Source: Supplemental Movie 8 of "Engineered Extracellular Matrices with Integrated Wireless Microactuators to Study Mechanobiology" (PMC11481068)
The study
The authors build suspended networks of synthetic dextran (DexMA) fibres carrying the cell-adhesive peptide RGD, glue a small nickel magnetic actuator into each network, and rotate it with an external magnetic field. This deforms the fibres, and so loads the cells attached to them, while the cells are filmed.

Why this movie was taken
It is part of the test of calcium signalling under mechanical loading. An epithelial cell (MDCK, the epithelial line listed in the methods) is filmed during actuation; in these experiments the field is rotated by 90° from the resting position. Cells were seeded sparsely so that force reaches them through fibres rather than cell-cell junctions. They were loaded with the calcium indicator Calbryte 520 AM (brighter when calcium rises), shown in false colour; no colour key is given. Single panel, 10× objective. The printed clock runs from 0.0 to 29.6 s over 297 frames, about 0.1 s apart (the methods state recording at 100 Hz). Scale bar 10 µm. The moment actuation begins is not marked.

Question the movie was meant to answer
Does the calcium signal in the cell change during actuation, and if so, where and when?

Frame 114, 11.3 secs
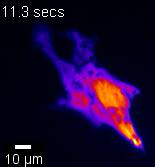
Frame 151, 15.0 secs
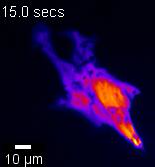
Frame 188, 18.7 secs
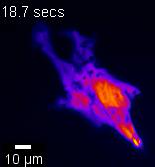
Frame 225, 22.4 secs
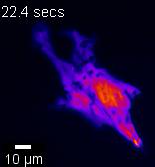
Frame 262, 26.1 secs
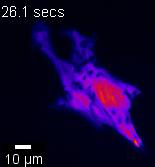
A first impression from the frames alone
Recovery speeds up at about 18 s while the cell is still held stretched. After a slow decline, the corner signal falls nearly twice as fast from about 17.5-18 s. The near half of the nucleus follows a second or two later, then the side patch from about 19 s. No movement or unloading is visible. One clearance process should slow as calcium falls, so faster decline implies that supply dropped, for example by membrane resealing or channel closure, or that removal was newly activated. Bleaching should not accelerate in this order.

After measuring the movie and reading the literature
Calcium recovery speeds up in a held, stretched cell
In the one stretched epithelial cell filmed, calcium first drained slowly, then from about 18 seconds drained roughly twice as fast, with the fastest fall coming earlier near the pulled corner than further in, although the cell made no visible step.

No blocker, dye-entry or unloading test exists for this cell, and it is the only cell filmed for calcium (1 of 1), so what follows separates one measured event from an untested cause.

When the actuator pulls this epithelial cell, it moves and stretches for about 1.2 s, then stops. Calcium rises at the pulled corner, spreads over the nucleus and body, and decays for the rest of the film.

Seen: the decay has a break. With colours converted back to intensity, the corner's decline steepens from 4.6 to 8.3 units per second at 17.9 s, the neck at 18.1 s, the near nucleus at 18.7 s and the far nucleus at 19.4 s; 79 of 85 blocks steepen. The fastest fall comes at 19.4 s beside the tip and 24.6 s at the far end. The order is not clean: the extreme tip breaks at 19.0 s, later than the corner behind it, and block hinge times barely depend on distance (rho 0.23). Smaller slope changes occur at other times. Lamp, clipping, compression and movement do not account for the break, and the authors' own plot, Fig. 5e, shows it without comment.

Inferred: a single first-order clearance process would not speed up. A nearly saturated dye could hide a smooth fall at the corner, but the far regions speed up at 1.4 to 2.9 times baseline, where the dye is far from full. Two families remain. In the first, something changed near the corner: the neck after 17 s is predicted from the corner with constants learned earlier, the corner's rate rise is transient, and a simple diffusion model gives the delayed far fall only for a tip change. In the second, removal rose through the whole cell: the first rate rise is of similar size everywhere, the far nucleus ends with a higher log-rate than the corner, and the corner-driven model fails for the nucleus and side patch. I favour the first at 0.6, not more.

Within it, channel closure, a sealed tear, the end of store release and extra local removal are not separated. Membrane pores elsewhere reseal in about 13-30 s (PMC9029135) and mechanically evoked plateaus without rupture last about 42 s (PMC10673841), so timing does not choose.

The other movies opened carry no calcium. The deciding test is dye entry with a channel blocker across many cells, asking whether the break matches the end of dye entry.

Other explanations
1. Cell-wide increase in removal (calmodulin-activated PMCA, SERCA) or emptying of mitochondria that had held up a plateau: 0.2. For: near-equal first rate rise across regions, far nucleus ending with the higher log-rate, whole-cell loss up 2-3 fold, side-patch plateau at 12-18 s ending. Against: about 5 s delay in fastest fall and transient rise at the corner. A graded version is not excluded. Not tested.

2. Dye saturation: 0.12 alone. For: with Fmax/F0 near 8 the corner's linear acceleration vanishes, and part of the delay with distance tracks F/F0 (partial correlation 0.36). Against: neck and nucleus accelerate at every Fmax/F0 tried; hinges occur at F/F0 from 8.8 to 1.4.

3. Extra removal confined to the corner: about 0.15, inside the local family; the simulation cannot separate it from supply loss.

4. Slippage or unloading too small to see: up to 0.1 as a cause of local closure, overlapping the local family. Tension is not measured; tip shift stays within about 0.13 um.

5. Colour map, compression, focus, lamp or bleaching: 0.03. Against: checks, and the same break in the authors' plot.

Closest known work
Nearest: PMC11481068 (source, opened), same cell and same traces; break plotted but not discussed. What is left as new is only its measurement, the delay in fastest fall with distance, and the inference of a local change, in one cell.
Other papers, opened as passages only:
- PMC7226253: Dictyostelium laser wounds; calcium rises at the wound, spreads, returns to rest; pores close in about 2-8 s. Differs: deliberate wound, no two-speed decay in the passages read.
- PMC9029135: AFM-made pores in lung cancer cells reseal in about 13-23 s, up to about 30 s. Similar to the 16-17 s from onset to break; no calcium trace in the passages read.
- PMC3413670: MDCK wounds, resealing seen as the end of dye loss; no subcellular calcium decay in the passages read.
- PMC3203865: local vibration of endothelial cells gives local or global calcium rises; no recovery break in the passages read.
- PMC10673841: deforming one neuron gives calcium plateaus of about 42 s without rupture; no inward off phase in the passages read.
- PMC3970745: mitochondria shape calcium decay in chromaffin cells; decays fitted as exponentials.
Other hits were seen only as titles and abstract openings.

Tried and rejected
- Fire-map artefact: value at hinge does not predict hinge time; synthetic exponential control shows no break near 18 s.
- Lamp or bleaching: background flat.
- Movement step at 18 s: none beyond a tip excursion of up to 0.18 px; the same fit recovered a synthetic 0.2/0.3 px shift.
- Single exponential with offset, 6-29.6 s: residual lag-1 autocorrelation 0.88-0.99, most positive peaks near 17-20 s.
- Simple corner-driven relaxation of the whole cell: works for the neck, fails for the nucleus and side patch.
- A clean inward front: hinge times depend only weakly on distance (rho 0.23), so no speed is claimed.
- Slow 0.09 rad/s rotation ending near 17.5 s (as in Movie 2): rejected because cell motion drops sharply after about 1.2 s; the rotation speed for Movie 8 is not in the passages read.

